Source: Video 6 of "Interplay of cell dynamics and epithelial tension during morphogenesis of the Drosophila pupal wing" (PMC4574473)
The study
The authors film the wing epithelium of living Drosophila pupae, track most of its cells, and use laser cuts, a dumpy mutant and theory to ask how cell behaviours and tissue stresses relate to wing shape.

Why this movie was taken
It maps local deformation (pure shear) and its cellular contributions in one unperturbed wild-type wing (label: WT control). Greyscale is E-Cadherin:GFP, marking cell outlines, projected from the dorsal cell layer; the wing was imaged about every 5 min at 25°C. The same wing is repeated in five panels: total tissue shear (cyan), shear by cell elongation change (green), by correlation effects (magenta), by cell divisions (yellow-orange) and by T1 transitions, i.e. neighbour exchanges (red). The lower-right panel is blank. Each bar is a local average on a grid; its direction gives the shear axis and its length the rate. Distal is right, the hinge side left, anterior up. The red clock gives hours after puparium formation (hAPF), about 15.3 to 31.4. No scale bar.

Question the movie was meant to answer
How are tissue shear and each cellular contribution oriented and distributed across the wing, and do they vary over time?

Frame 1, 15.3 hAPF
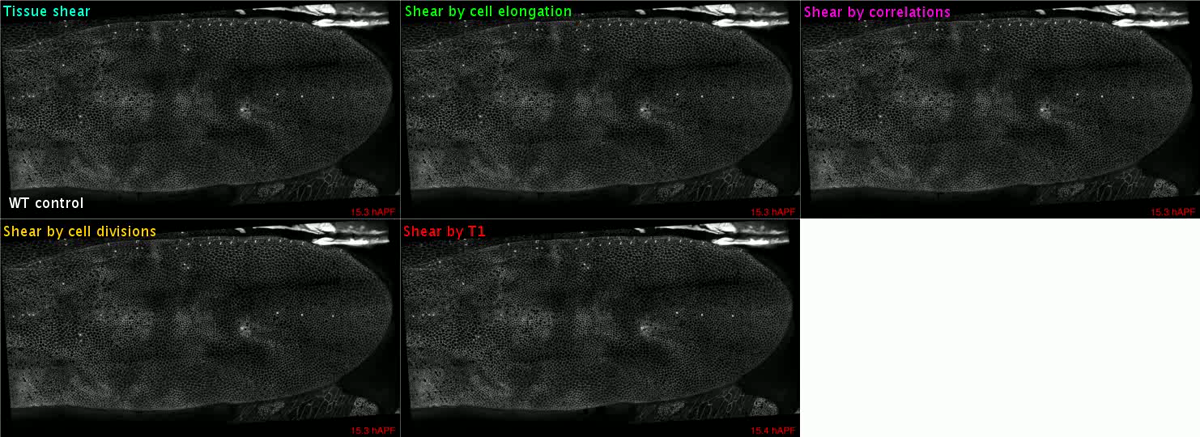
The pupal wing blade is an epithelial sheet whose cells are joined at their apices by E-Cadherin belts; the GFP tag on E-Cadherin outlines each cell in the dorsal layer. Brighter dots ranked along the anterior margin, and a sparser line of them along the proximal-distal axis in the distal blade, are probably sensory organ cells, with small, rich junctions.

Other work shows that from about 16 hAPF the hinge contracts and pulls on the blade, while the Dumpy-containing extracellular matrix anchors the margin to the cuticle. The resulting tension helps make the blade longer and narrower. Cells can accommodate such shear by stretching, by dividing with an orientation, or by swapping neighbours (T1s); correlation effects add a further term, for example when rotation and cell elongation vary together across a region. The analysis asks how much each contributes, where, and along which axis.

At 15.3 hAPF the blade is still broad, with a rounded tip, and its cells are densely packed, with no strong common elongation evident at this resolution. No shear bars are drawn yet, so this frame gives the starting geometry but no rates; it cannot show whether the tissue is already flowing or under tension.

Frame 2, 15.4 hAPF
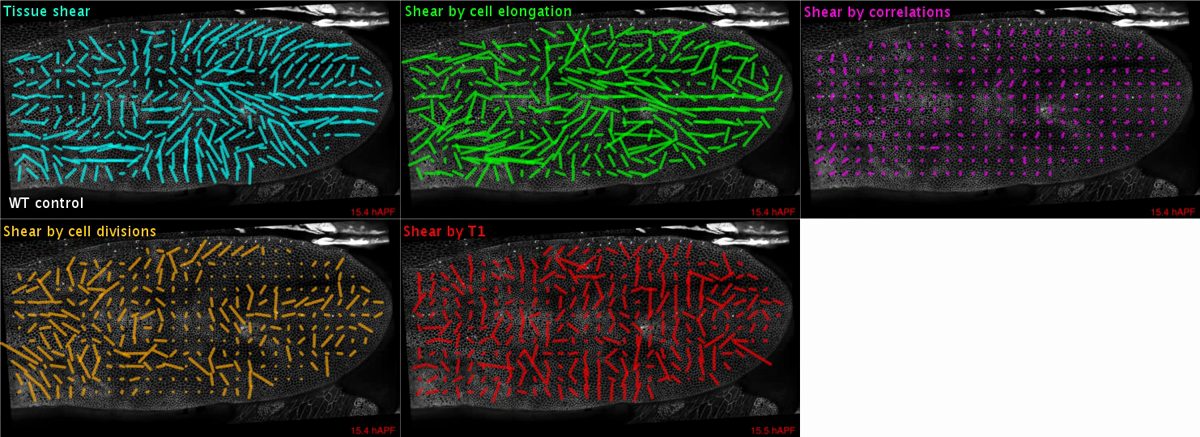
The wing epithelium is already deforming, and its cells are stretching along the proximal-distal axis faster than the tissue itself elongates in places. The bars appear because the rate overlay begins here, so they do not mark an onset; cell outlines and blade shape barely change. Total shear is locally ordered but not uniform: it runs roughly proximal-distal in the central distal blade, tilts obliquely near the anterior margin, and turns steeply across the wing in mid-posterior tissue around the border between hinge and blade.

Elongation-change bars mostly lie near the long axis, whereas many T1 bars stand across it. Neighbour exchanges there extend the tissue along the anterior-posterior axis, partly offsetting the cell stretching. That opposition suggests the T1s are not simply relaxing imposed tension; active junction remodelling could drive them and leave cells elongated.

Division shear is patchy, with mixed axes, probably reflecting scattered mitoses. It is strongest in the prospective hinge, which still fills about the proximal two-fifths of the imaged wing, rather than in the blade. Correlations contribute little except proximally. Estimates over so short a time are noisy, so persistence needs later frames.

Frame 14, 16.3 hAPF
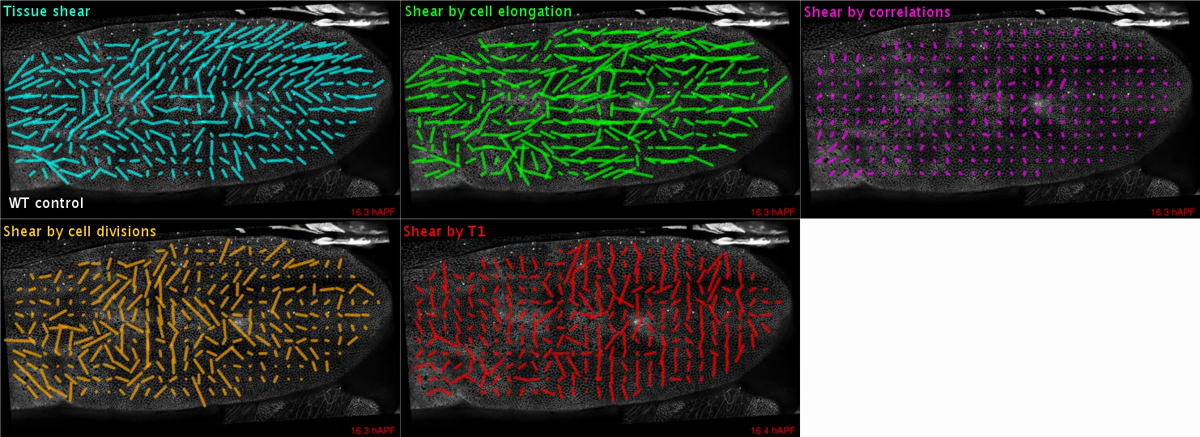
The wing is settling into a more coordinated pattern, with cells stretching along the proximal-distal axis while their neighbour exchanges extend the blade across it. Elongation-change bars now lie near the long axis over most of the wing, except in a disordered posterior patch of the prospective hinge, and T1 bars stand more consistently across it, particularly centrally and distally. This opposition has persisted for almost an hour, so it is unlikely to be noise and strengthens the case that T1s are not just relaxing stretch. Other work supports polarised remodelling: at 16-18 hAPF Fat-Dachsous signalling acting through Dachs biases T1s and divisions towards the anterior-posterior axis, while tension is still nearly isotropic at 16 hAPF (PMC7617321).

Total shear changes gradually: the transverse extension in the mid-posterior wing shrinks, while the anterior side keeps its strong oblique extension. The spreading long-axis stretch is probably early hinge pull against the anchored margin.

Division shear spreads from the hinge towards the blade. A band of divisions at the border between them now extends the tissue mainly across the wing, alongside the transverse T1s; elsewhere the axes stay mixed. Correlations remain small.

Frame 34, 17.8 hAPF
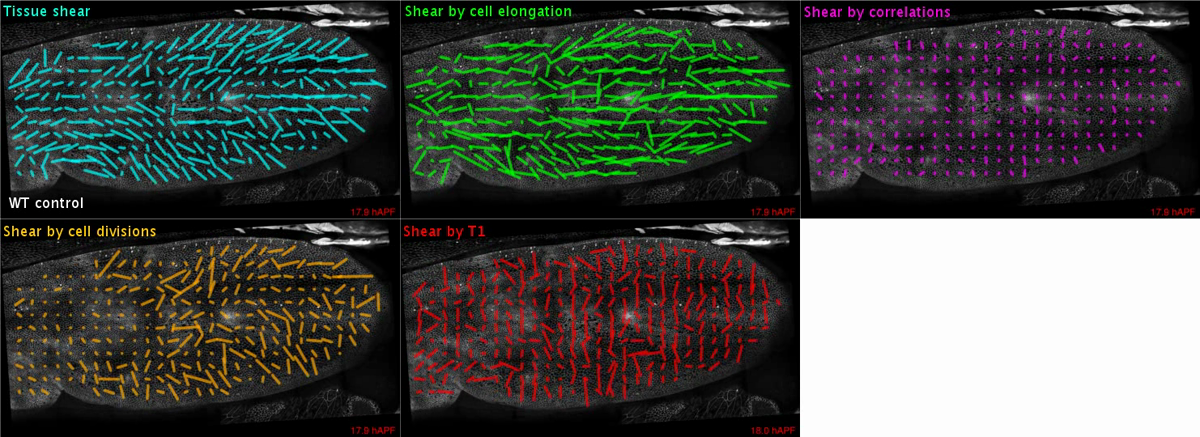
The blade is now shearing in a distally opening fan: bars tilt toward the anterior margin on the anterior side and toward the posterior margin on the posterior side, with long-axis extension between. The transverse patch in the mid-posterior wing has given way to this pattern. Midline tissue flows hingeward at about 2% of the imaged wing's length per hour, while tissue at both margins hardly moves, and that velocity difference produces the mirrored shear. Hinge pull against matrix anchorage is a plausible cause, though neither force is measured here.

Division shear has progressively faded in the hinge region while remaining strong in the blade and rising distally and posteriorly. It therefore looks like a passing wave rather than simple spreading, probably as hinge cells finish a round of mitosis before distal blade cells. Bars report net oriented shear, so isotropic divisions could be hidden. The transverse bias of divisions near the hinge-blade border has gone; their axes fan obliquely near both blade margins, roughly like the local tissue shear, but stay mixed centrally.

Cells still stretch lengthwise against transverse T1s, now also across much of the formerly disordered posterior hinge patch.

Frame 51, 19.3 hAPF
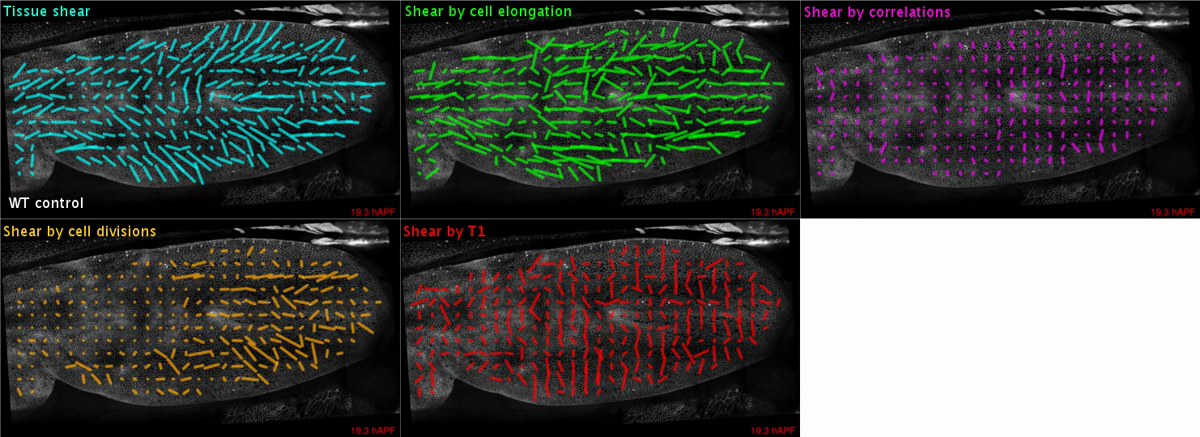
The wing's mitotic activity is retreating distally: division shear is now nearly absent in the hinge and weakening in the most proximal blade, but persists distal to the bright E-Cadherin spot in the proximal blade. This steady retreat supports the passing-wave reading. Where divisions remain, their shear now has a net long-axis bias, lengthwise on the distal anterior side and oblique on the posterior side. They share a local orientation better than before, perhaps guided by stretched cell shapes or local stress, although T1s in the same tissue still stand across the wing.

Tissue shear keeps its distally opening fan, but midline tissue just proximal to the bright spot, at the base of the blade, now extends more clearly across the wing. Hingeward flow is fastest near the spot and slows towards the hinge, so this tissue is squeezed lengthwise at roughly 3-5% per hour. A contraction zone spanning the hinge and the base of the blade could produce that; transverse T1s and steeply stretching cells there take up the deformation.

Elsewhere, cells still mostly stretch lengthwise against transverse T1s, although elongation bars look somewhat shorter, especially distally. Correlations stay small, apart from a steep distal-posterior patch that rose and faded.

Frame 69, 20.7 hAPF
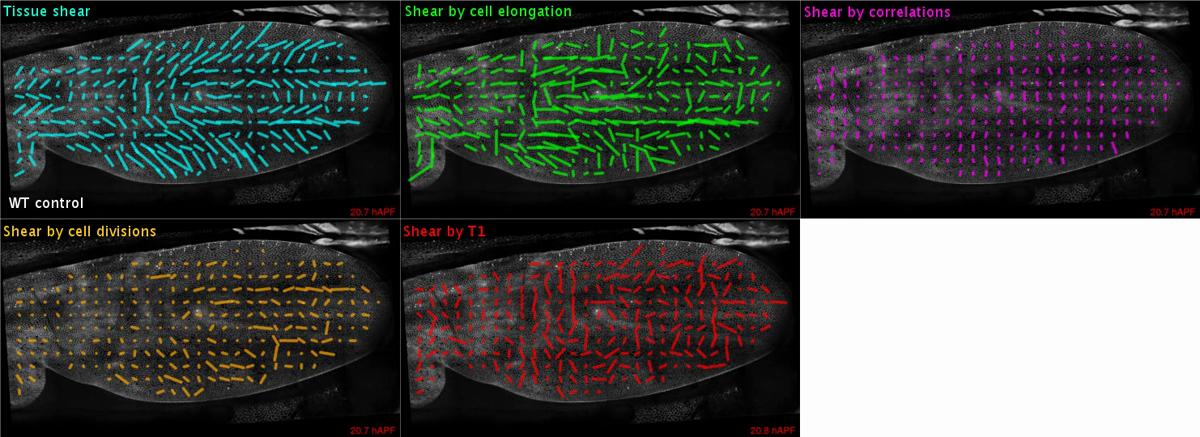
The blade is losing the opposition between lengthwise cell stretching and transverse neighbour exchanges, first in its distal half. T1 bars there have shortened and scattered, several now lying obliquely or along the long axis, while elongation bars have also shortened and mixed in direction. Cells are therefore gaining elongation more slowly there, not necessarily becoming rounder. The T1s may be passing from an active transverse bias towards relieving accumulated stretch, but their axes are still too mixed to establish a reversal. In other wings, tissue tension has become strongly proximal-distal by 20 hAPF (PMC7617321), which could turn them.

Tissue shear keeps its distal fan. The bright spot in the proximal blade drifts steadily hingeward, by about 2.5% of the imaged wing's length per hour, while the tip barely moves, direct support for hingeward flow against a restrained tip. The transverse shear patch moves proximally too, and a column of steeply stretching cells stands beside the hinge-blade border. Hingeward flow slows from the proximal blade into the hinge, so this tissue is being compressed lengthwise; it probably marks the contracting hinge.

Division shear keeps fading as the mitotic wave wanes; its remaining bars lie mostly along the long axis. Correlations remain minor.

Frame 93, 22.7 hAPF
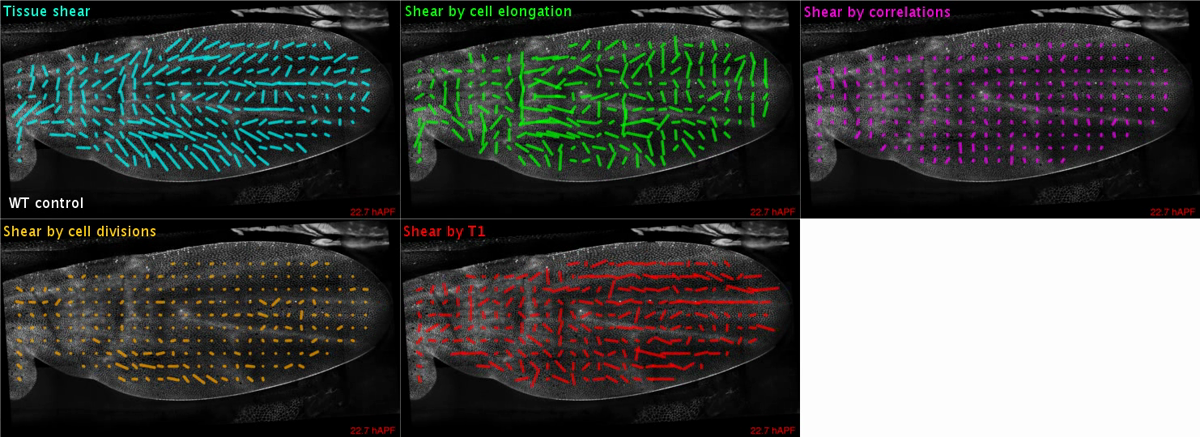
The blade's neighbour exchanges have reversed, so T1s distal to the bright proximal-blade spot now extend tissue along the proximal-distal axis. Lengthwise T1 bars became progressively more continuous there, while those nearer the hinge remain mixed or transverse. This settles the ambiguity at 20.7 hAPF and fits T1s relieving accumulated stretch, though a change in active junction remodelling could contribute.

Near the tip, elongation-change bars increasingly stand across the wing: cells there are losing lengthwise stretch, not necessarily becoming transversely elongated. Tissue shear stays largely lengthwise because T1s now supply it. Proximal-blade cells are still stretching lengthwise, so the switch is more advanced distally.

The hinge has switched as well: its cells, which had been stretching lengthwise, now stretch across the wing. The spot continues drifting hingeward, and the tissue proximal to the hinge-blade border shortens lengthwise by about 3-6% per hour, so the transverse band there reports hinge contraction rather than blade behaviour. Division shear has nearly vanished except for a proximal-posterior strip of the blade and short distal bars. Brightening longitudinal streaks in the distal blade are probably emerging veins, whose cells may have smaller apices or richer E-Cadherin junctions.

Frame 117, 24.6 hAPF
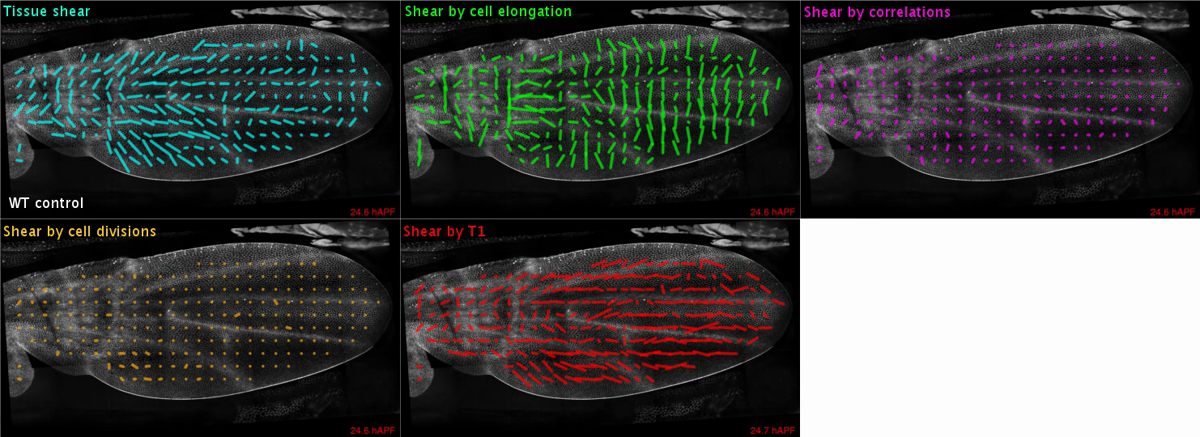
The blade is now trading cell stretch for neighbour exchange across its distal half, and this switch is moving toward the hinge. Lengthwise T1s fill in progressively from the distal blade towards the bright proximal-blade spot and into the posterior region, while transverse elongation-change bars spread behind them from the tip. Cells are therefore losing lengthwise stretch where T1s extend the tissue along that axis. The matching advance strengthens the reading that T1s relax stored stretch, though a polarised junction programme remains possible.

Distal tissue shear has shortened even though T1s stay strong, because cell shape recovery offsets much of their extension. Just distal to the hinge, cells still stretch lengthwise and tissue shear stays strong. The spot keeps drifting hingeward, and proximal to the hinge-blade border the hinge keeps shortening lengthwise and shearing transversely, so hinge pull probably continues.

Division shear has almost gone, including in the posterior strip. E-Cadherin streaks have sharpened along the longitudinal veins. Two fainter posterior branches have emerged: the most posterior longitudinal vein, already reaching the margin, and a short bar that is probably the posterior crossvein.

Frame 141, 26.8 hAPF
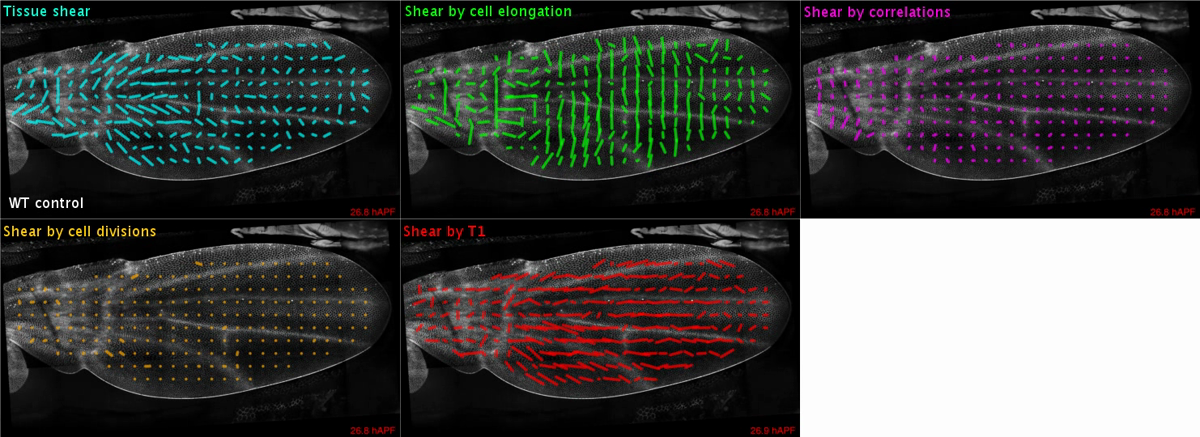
The blade's relaxation front has moved into its proximal part. Cells in the proximal-posterior region, where elongation-change bars were mixed, now lose lengthwise stretch as strongly as those farther distally, and lengthwise T1s have become more continuous around the bright proximal-blade spot. This further tip-to-hinge advance again fits T1s relaxing stored stretch.

Near the tip, both elongation-change and T1 bars have shortened and their axes have mixed, so cells there may have little excess stretch left to release. Across much of the distal half, T1 extension and cell-shape recovery nearly cancel: the cells keep rearranging while the tissue itself barely shears.

Tissue shear remains strong mainly in the proximal blade, fanning toward both margins. The spot still creeps hingeward, the hinge still shortens lengthwise, and cells just distal to it still stretch lengthwise in a shrinking zone, so pull probably persists there. Divisions contribute almost nothing, and correlations remain minor outside the hinge. Veins keep sharpening, and the posterior crossvein now clearly joins the two longitudinal veins beside it.

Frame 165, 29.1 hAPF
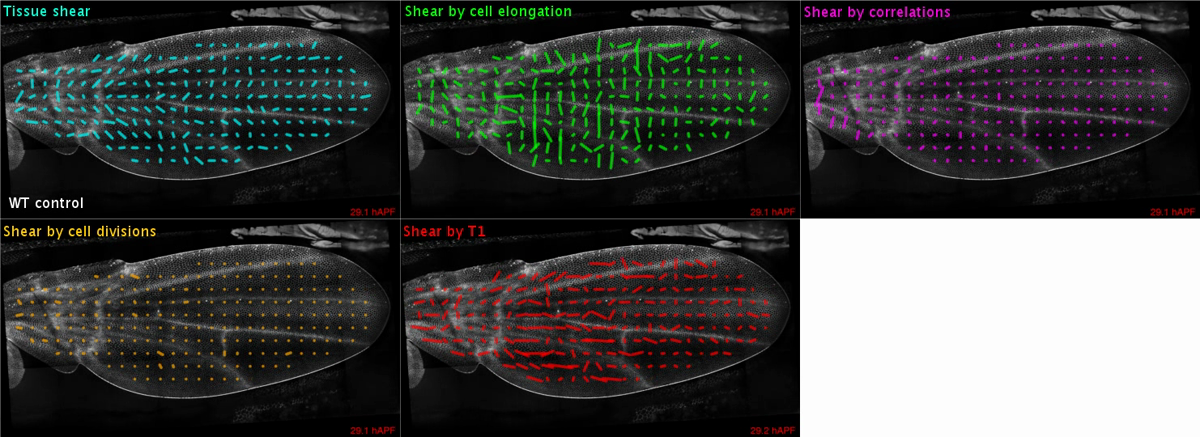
The blade is quieting: neighbour exchanges, cell-shape recovery and tissue shear have all slowed together. Lengthwise T1 bars shortened first across the distal half, where their axes are now scattered, then proximally; the longest remaining ones lie in the central and posterior proximal blade. Transverse elongation-change bars shrank in parallel and survive mainly in the same region. This shared tip-to-hinge decline is what exhaustion of stored stretch would produce, although a general drop in junction remodelling could also slow T1s and leave cells stretched; rates alone cannot separate these.

Proximal tissue shear, until now the strongest, has also shortened, the bright proximal-blade spot has almost stopped drifting, and the zone of lengthwise-stretching cells beside the hinge is smaller and more mixed. Hinge shortening has slowed too, so hinge pull is probably no longer driving much flow. In other work, tension along the long axis diminishes by 27 hAPF (PMC11806038), but some could persist here.

Divisions remain negligible. Correlations fluctuate at the hinge's proximal edge, perhaps through local rotation or poorer averaging there, and stay small elsewhere. Veins keep sharpening, and a short anterior crossvein now runs from the bright spot to the vein beside it, so the spot is probably the crossvein's sensory organ.

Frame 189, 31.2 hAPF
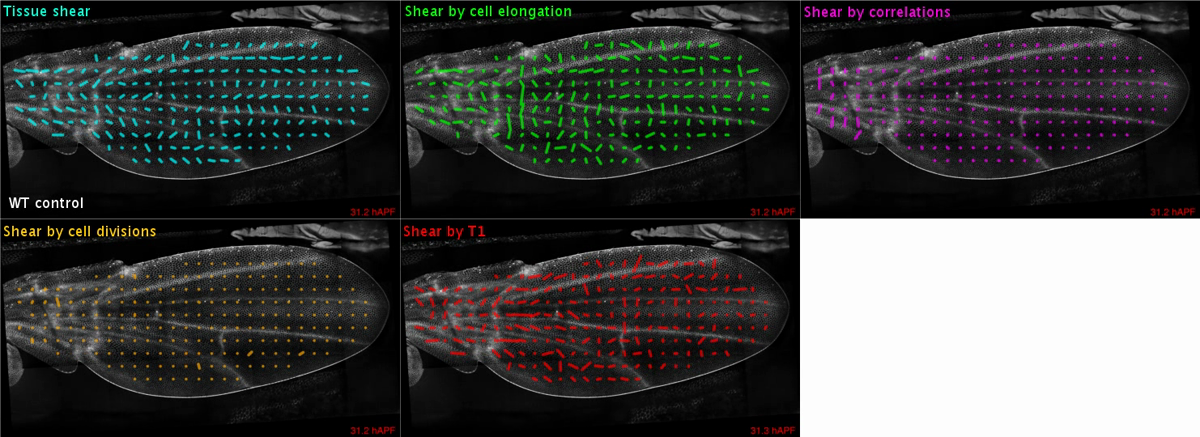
The blade has largely stopped relaxing. Lengthwise T1s shortened and broke up during the first hour or so of the interval, and the transverse cell-shape recovery paired with them weakened in step. What remains is short and mixed: a little lengthwise T1 shear against steep elongation change survives just distal to the hinge, the last stop of the tip-to-hinge decline. Elsewhere T1 and elongation bars change axis from moment to moment, so they probably reflect undirected junction swaps and measurement noise rather than polarised rearrangement.

Tissue shear is weak, retaining mainly a slight lengthwise bias distally. The anterior-crossvein landmark no longer drifts relative to the tip, the hinge has practically stopped shortening, and the blade outline is unchanged, so flow has almost ended. That fits hinge pull having ceased or come into balance with resistance, but residual tension would not show here.

Divisions stay negligible, and hinge correlations have partly subsided. Overall, cells first stretched lengthwise against transverse T1s, then lengthwise T1s relaxed that stretch while shear faded.

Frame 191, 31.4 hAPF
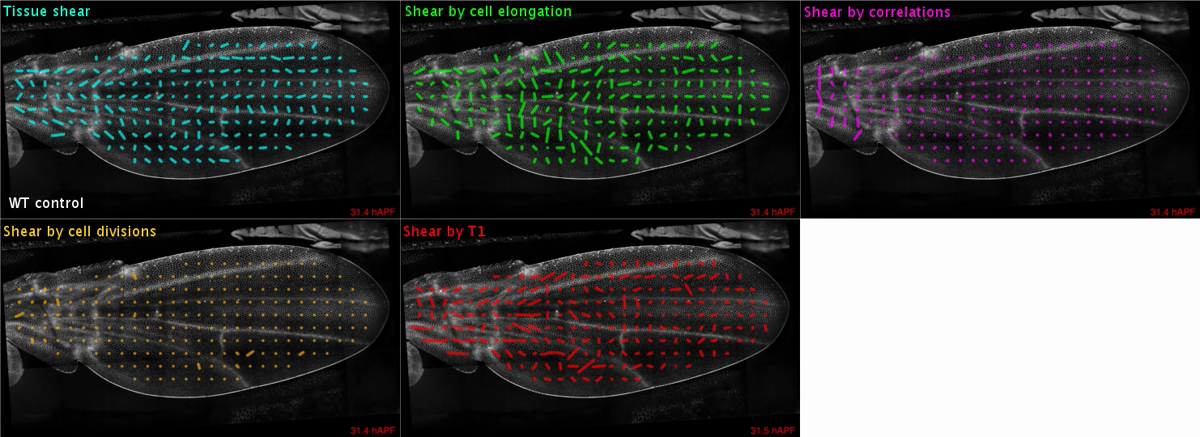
The blade stays in its near-arrested state, with no coordinated change over these last few minutes: its outline, veins and anterior-crossvein landmark hold still, and tissue shear remains weak. A few neighbour exchanges still occur. In small patches near the anterior margin and proximal to the posterior crossvein, oblique T1 bars are matched by elongation-change bars lying roughly at right angles, so the local swaps are absorbed by cell shape and barely deform the tissue. When total shear is near zero the terms must nearly cancel, and tracking errors would give the same mirrored pairs, so this alone does not show stress relaxation.

Just distal to the hinge, the steep elongation-change bars shorten while some lengthwise T1s persist, perhaps the remnant of the relaxation. Divisions stay negligible. Correlations at the hinge's proximal edge have lengthened again, so the earlier partial decline was probably fluctuation. Whether tension has also dissipated would need a laser cut to test.

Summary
The pupal wing is an E-Cadherin-joined epithelium that reshapes as flow toward the hinge meets a restrained margin. Its cells first absorb the shear by stretching, then release that stretch by exchanging neighbours. From about 15.4 to 19.3 hAPF, most cells stretched along the proximal-distal axis while T1s extended tissue across it. Division shear faded first in the prospective hinge, which initially fills about two-fifths of the imaged wing, then in the blade, and turned lengthwise. The stretch-T1 opposition suggests that early T1s are actively polarised; other work implicates Fat-Dachsous signalling (PMC7617321). Around 20.7 hAPF, distal T1s lost their transverse bias, and by 22.7 hAPF they extended the blade lengthwise distal to the anterior-crossvein landmark. From 22.7 to 26.8 hAPF, this state advanced toward the hinge as cells lost lengthwise stretch. The landmark drifted hingeward by over a fifth of the imaged wing's length, mostly before 25 hAPF, while the tip stayed nearly fixed. All rates declined by 29.1 hAPF, and only weak, mixed shear remained at 31.4. Hinge pull against matrix anchorage is the likely drive: the hinge visibly shortens, and in the dumpy mutant movie the tip retracts. No force was measured here.

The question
The movie answers it clearly for broad patterns in this wing, and partly for cause. Tissue shear forms a distally opening fan, lengthwise along the midline and oblique near both margins (17.8 hAPF), because midline tissue flows hingeward while the margins hardly move. It later concentrates in the proximal blade (26.8) and fades (31.4). Elongation change is mainly lengthwise at 17.8, mixed at 22.7 and transverse over most of the blade at 26.8; hinge cells switch by about 22. T1 shear reverses from transverse (17.8) to lengthwise (22.7, 26.8). Division shear moves as a wave from hinge to distal blade, is transverse near their border at 16.3, lengthwise overall by 19.3, and nearly gone by 24.6. Correlations are small except near the hinge. All contributions therefore vary in space and time. One wing cannot show reproducibility, and short-interval bars are noisy.

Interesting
1. Division shear turns lengthwise about two hours or more before T1s do: in the blade distal to the landmark it is already lengthwise at 19.3 hAPF, while T1s reverse only around 20.7-21.4. In the dumpy movie divisions also turn first (about 19 hAPF) and T1s later (about 24). Division axes may follow cell shape or rising tension sooner, while polarised junction remodelling holds T1s transverse. The order is clear, though from one wing each; the cause is uncertain. Compare both axes in dachs mutants and after severing the hinge at 17 hAPF.

2. The hinge shortens lengthwise at roughly 2-6% per hour from about 18 to 27 hAPF. Its transverse shear band marks this convergence, whose distal edge moves from just proximal to the landmark (19.3) to the hinge-blade border (24.6 onward). Contraction may withdraw from the blade into the hinge, or blade stretching may overtake it. The kinematics are clear, the cause is not. Image myosin and cut along both axes on either side of that edge.

3. Longitudinal E-Cadherin streaks, probably veins, become visible between about 20.7 and 22.7 hAPF, as T1s reverse. Vein cells could stiffen the blade or guide exchanges, but the coincidence may be only developmental timing; confidence is low. Compare T1 orientation and rate in vein and intervein cells, and in wings with veins removed or added by altering EGFR signalling.

